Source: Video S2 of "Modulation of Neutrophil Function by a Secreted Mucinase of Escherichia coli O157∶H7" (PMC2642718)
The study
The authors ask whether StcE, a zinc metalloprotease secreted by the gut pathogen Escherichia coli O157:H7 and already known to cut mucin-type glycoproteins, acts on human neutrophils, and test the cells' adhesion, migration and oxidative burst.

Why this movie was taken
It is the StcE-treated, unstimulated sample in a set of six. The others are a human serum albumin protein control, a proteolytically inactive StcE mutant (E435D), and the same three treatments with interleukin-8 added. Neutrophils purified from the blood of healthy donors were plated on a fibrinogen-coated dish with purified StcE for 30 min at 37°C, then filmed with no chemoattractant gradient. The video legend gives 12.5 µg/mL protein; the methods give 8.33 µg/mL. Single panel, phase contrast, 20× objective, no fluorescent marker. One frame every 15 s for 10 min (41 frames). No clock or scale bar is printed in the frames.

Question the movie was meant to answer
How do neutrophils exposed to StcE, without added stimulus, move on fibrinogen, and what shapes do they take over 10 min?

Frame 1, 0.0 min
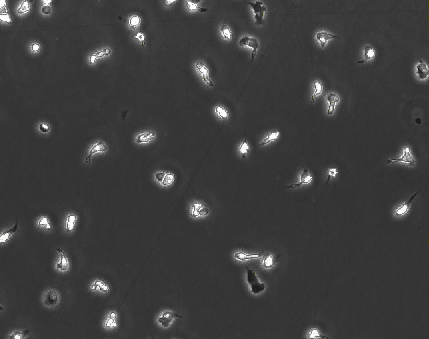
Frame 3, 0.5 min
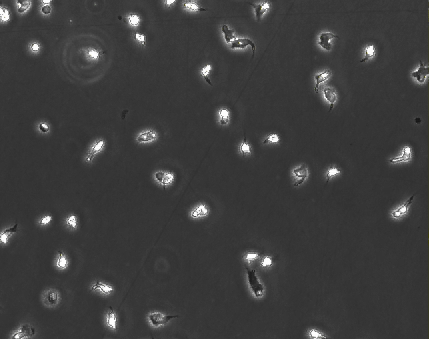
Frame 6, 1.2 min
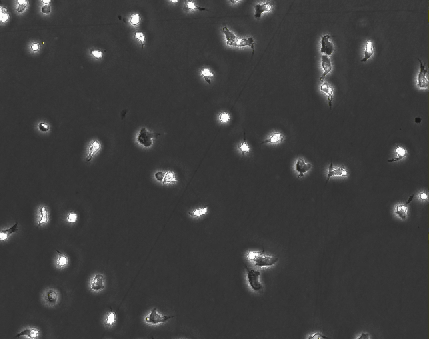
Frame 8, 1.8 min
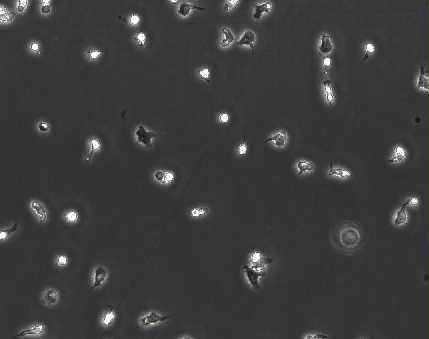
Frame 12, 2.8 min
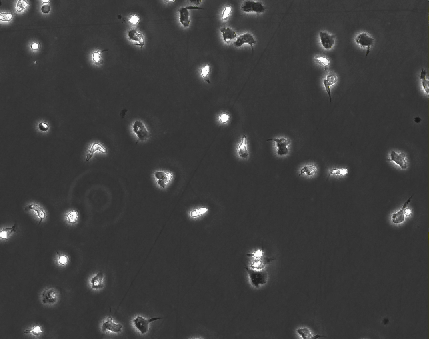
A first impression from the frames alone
Neighbouring cells begin with tails pointing roughly the same way. Seen: at 0.0 min most tailed cells in the close-up have tails directed down or to the lower left, with bodies toward the upper right. Several cells outside it match, though others, such as the bottom cell with a rightward tail, do not. Alignment loosens as cells turn. The notes report little shared travel direction but do not test initial orientation. Inference: a common cue may have acted before filming, such as fluid movement from handling, a transient soluble gradient or shear on weakly held rears. Early passive drift of the compact cell is also toward the lower left, so flow is a strong candidate. Flow-made tails would change how tail counts are compared between treatments.

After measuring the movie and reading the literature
Starting tail alignment is suggestive but not established
In the first frame 12 of 22 neutrophil tails point roughly the way loose debris drifts, but 6 of 22 point the opposite way and the result depends on how a few cells are scored, so this film cannot show that one common cue, such as fluid flow, set the tails.

First, what went against the finding. Over all 22 tails I could read in frame 1, alignment across the field is not significant (R=0.33, p=0.095), nor is the right-third close-up by itself (9 tails, p=0.16-0.19). The decisive test, a sealed and settled dish, cannot be run on these films.

What is seen: in the upper field many tails do point down or to the lower left. With crops shuffled, rotated and mirrored, 13 upper tails gave R=0.73. That region was chosen after looking. Allowing for any half of the field gives p=0.009 against uniform angles and 0.12 against shuffled ones; with border tails 0.020 and 0.023. One upper cell has two projections; scoring the lasting one instead raises the scan p to 0.12-0.39. So the bias is suggestive but hangs on few cells.

Fluid does drift. Out-of-focus floating objects move straight down and small drifters near the dish mostly to the lower left. Of 22 tails, 12 lie within 60 degrees of that drift and 6 oppose it. The match is p=0.002-0.008 in the blind set, 0.024-0.048 with border tails, and 0.13 or 0.08 if the two-tailed cell is also rescored.

Is flow the cause? Untested. Against it: later, with drift still seen around frames 25-30, tails are split 4 with and 4 against at both frame 21 (of 12) and frame 41 (of 14); one tail of 6 followed stays pointed against the drift for about 3 minutes; the drift seen would pull with only about 0.1-0.2 pN on assumed scale and height, far below the flow in the studies opened. For it: in E435D plus IL-8, 4 of 7 tails follow that film's drift and none oppose it (p=0.11). StcE plus IL-8 shows nothing (9 tails, R=0.04). Both samples have power below one half, so non-repetition is weak evidence.

I withdraw my earlier statement that the alignment is gone within 1-2 minutes: about 9 of 13 upper tails keep direction to frame 6 by eye, and the fall is significant only in the upper field by frames 21 and 41.

The paper explains the tails by failed uropod release and does not discuss direction in what I read (Figure 6 in a check, supplements). My reading, by inference, is a local run of persistent tails, about 0.60; flow about 0.30.

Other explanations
1. Flow, before or during filming: about 0.30. For: direction match above; S6 (4 of 7 with drift, 0 of 7 against). Against: 6 of 22 tails opposed; drift persists when 4 of 12 tails are with it and 4 of 12 against at frame 21, and 4 and 4 of 14 at frame 41; S5 R=0.04, though its drift direction was not consistent. Drag from the drift seen is about 0.1–0.2 pN per cell and stress about 0.001–0.002 dyn/cm2, on assumed 0.6–1.0 um/px and an assumed 3 um drifter height. Stronger handling flow cannot be tested.
2. Transient soluble gradient: about 0.05. Tailed cells did not travel together (n=13, R=0.19) and moved away from their tails in only 8 of 13 (p=0.18); all cells p=0.53.
3. Scratch guidance: about 0.04. Two-way alignment p=0.22 open, 0.32 blind.
4. Stage or image artefact: about 0.01.

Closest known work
PMC2642718 (opened): nearest; same film, explains the tails by impaired uropod release; does not treat direction. PMC10651737 (opened, passages): leukocyte steering by flow, T-cell uropod as 'wind vane', neutrophils moving downstream at 8 dyn/cm2 on ICAM-1; same idea, far stronger flow, a different surface. PMC4928115 (opened, passages): tethers behind neutrophils rolling at 6–10 dyn/cm2. PMC9630475 and PMC3808352 (search openings only): uropod retraction defects. Left as new: only a possible, unestablished match between starting tails and weak drift. Searches: checks.

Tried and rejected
First version of this report called the alignment chance-level and gone by 1–2 min; the half-plane scan, bootstrap and crops do not support that wording. Automatic tail detector found 4 tails and its run then failed. Cross-correlation flow estimates mix slow and fast objects, so hand-read tracks were used. Scratch axis and travel-versus-tail tests: not significant. Limits: the blind set was made after I had seen frame 1; ambiguous tails were skipped by judgement; the two-tailed cell was rescored after seeing its later frames; -115 was chosen after seeing tails and drift (other angles); the 'novelty' label means not established as a field-wide effect, not proven absent.

